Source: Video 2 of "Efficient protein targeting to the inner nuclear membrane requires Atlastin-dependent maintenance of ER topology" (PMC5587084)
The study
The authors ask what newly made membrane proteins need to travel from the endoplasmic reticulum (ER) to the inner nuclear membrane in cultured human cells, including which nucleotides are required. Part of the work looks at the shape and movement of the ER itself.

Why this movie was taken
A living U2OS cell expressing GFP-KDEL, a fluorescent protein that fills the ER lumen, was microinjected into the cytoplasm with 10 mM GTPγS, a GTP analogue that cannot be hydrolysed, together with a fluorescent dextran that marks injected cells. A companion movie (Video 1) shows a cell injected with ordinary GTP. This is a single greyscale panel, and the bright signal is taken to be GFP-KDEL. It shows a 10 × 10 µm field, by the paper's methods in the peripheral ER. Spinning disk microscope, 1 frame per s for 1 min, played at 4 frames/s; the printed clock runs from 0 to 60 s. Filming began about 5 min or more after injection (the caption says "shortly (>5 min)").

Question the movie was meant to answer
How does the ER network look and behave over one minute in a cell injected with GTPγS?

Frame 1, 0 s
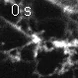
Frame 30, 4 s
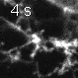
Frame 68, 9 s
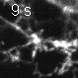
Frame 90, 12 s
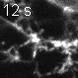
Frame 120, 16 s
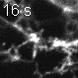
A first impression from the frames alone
The sparse network looks arrested, with losses as scarce as gains. Seen: the same hub, upper tubule, small ring, dense patch and wide gaps persist from 0 to 60 s. I see no tubule clearly retracting fully across a gap, and none crossing one to make a lasting junction. Inference: if GTPγS blocked only fusion while tubules kept retracting and detaching, the mesh should keep losing links. Either loss is also slow here (no pull on tubules, altered microtubules, stabilising tethers), or the network had already reached an end state before filming. The notes mainly argue from missing gains; the missing losses are equally informative. One minute in one cell may simply be too short to catch losses.

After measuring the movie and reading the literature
ER network slows, but small meshes still close
In this one cell given a non-hydrolysable GTP analogue, the ER framework moves little for a minute, yet one small mesh closes and another shrinks, so the film cannot say whether loss of links is blocked or there are simply few links left to lose.

The test this claim needs, losses per existing link, did not work. My automatic counter of mesh splits and merges was unstable, and at face value gave Video 2 as many merges (5-7) as some controls (GTP 2-13, RFP 3-12) despite fewer meshes. What follows is narrower.

The ER normally rebuilds itself: tubules grow and fuse to make meshes, others slide together and close. Atlastin, a GTPase, does the fusing. If GTPγS stopped only fusion, losses might be expected to continue visibly.

The stillness is real in this one field. The file has about 60 distinct images, steady brightness and little drift. After 50 s the image correlates 0.83 with itself, like the one cytATL2 field (0.84), unlike GTP (0.36), RFP (0.43) and R244Q (0.23). Dense meshes overlap by chance, so I divided ridge displacement by chance. At 30 s loss and gain are 0.21 and 0.18 here, 0.13 and 0.12 in cytATL2, 0.59-0.84 in three controls. At 5 s the gap to GTP is only 1.5 fold, and raw fractions hardly separate. This scores tubules leaving places, not links breaking.

Losses are not absent. The small mesh between hub and bar fills in, its darkest value rising from 21 to 62, and the left ring shrinks from about 30 to 5 px at one threshold. Mesh number drifts from 18 to 15, and lost ridge slightly exceeds gained. I saw no wide-gap retraction and no clear lasting new crossing. Holes this small could also close by z movement.

Are missing losses informative? Barely. Attachment rates in Fig. 3F and 23-45 meshes per control field predict about 1-5 losses here in a minute (inference). One closure and one partial closure fit an ordinary rate. Late fragmentation in other cells (Fig. 3E) argues against a permanent end state.

My preferred reading, at about 55%, is a general slow-down of an already sparse ER, which the source states as a 'global reduction in ER dynamics'. It scored attachments only. The nearest opened paper, Wang 2016, found that formed extract networks resist GTPγS better than forming ones, and disassemble at enough dose. Cause is untested: nothing here marks microtubules, motors or tethers.

Verdict: persistence confirmed in 1 of 1 GTPγS field; 'losses as scarce as gains' not established; interpretation cannot be decided. Only a per-link loss score across many cells would add something new.

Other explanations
1. Ordinary loss rate per link, few links left, short film (about 33% as the main reason). For: about 7 gains/min near steady state (Fig. 3F) over about 23 polygons (Fig. 5A, RFP) to about 45 meshes (my mask, Video 1) gives roughly 0.15-0.3 losses per mesh per min, so 6-18 meshes predict about 1-5 losses; 1 closure plus 1 partial cannot reject this (inference). Against: normalised displacement 2.8-3.8 fold lower, but that also counts sliding.
2. Stabilising tethers such as GTPγS-locked atlastin (about 5%, untested). For: a tethering-only atlastin R77A restores cargo mobility. Against: the single cytATL2 field is equally still; GTPγS or cytATL2 disassembles extract networks at enough dose.
3. Loss of microtubule or Rab-driven pull: one possible cause of explanation 1 above all, not separable here. For: fewer total attempts in Fig. 3F. The cytATL2 likeness only hints that fusion block may suffice; chronic expression is a different state.
4. Artefact (about 4%): focus or z movement could fake the mesh closing, since the holes are near the resolution limit. Focus metric falls slightly, 0.068 to 0.062. Freeze, bleaching and drift do not explain the stillness.
5. True end state before filming (about 3%). Against: late fragmentation in other cells (Fig. 3E) and slow change in this film.

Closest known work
Nearest: PMC5021524 (Wang 2016, opened). Same: GTPγS or cytATL disassembles preformed frog-extract networks, tubules often detaching first, while maintenance is less sensitive than formation. Differs: extract, not a GTPγS-injected living cell; no per-link loss rate in the passages read. Left as new: only a measured loss rate per existing link in living cells, which this movie does not supply.
PMC5587084 (source, opened): reports the slow-down and later fragmentation; loss not scored.
PMC11494354 (liquid-network model, opened): tension-driven shrinking vs tubule growth; pinning slows rearrangement. No GTPγS in passages read.
PMC6628656 (opened, passages): tethering-only atlastin and cargo mobility.
PMC6876568 (opened, passages): reticulon fission opposes atlastin fusion.

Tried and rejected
Automatic mesh split/merge counts: threshold-dependent, flicker recounted; not used as a rate, though it runs against the claim. Raw skeleton loss fractions: biased by mesh density, chance value 0.19 in GTP vs 0.56 here, so normalised. First registration script failed on an argument error, rerun in a check. Rod reaching the lower junction as a new attachment: gap signal 13-34 with no step. Area of the large left polygon: opens and closes with threshold. Searches for GTPγS effects on ER tubule motility and for slow junction dynamics gave nothing closer.

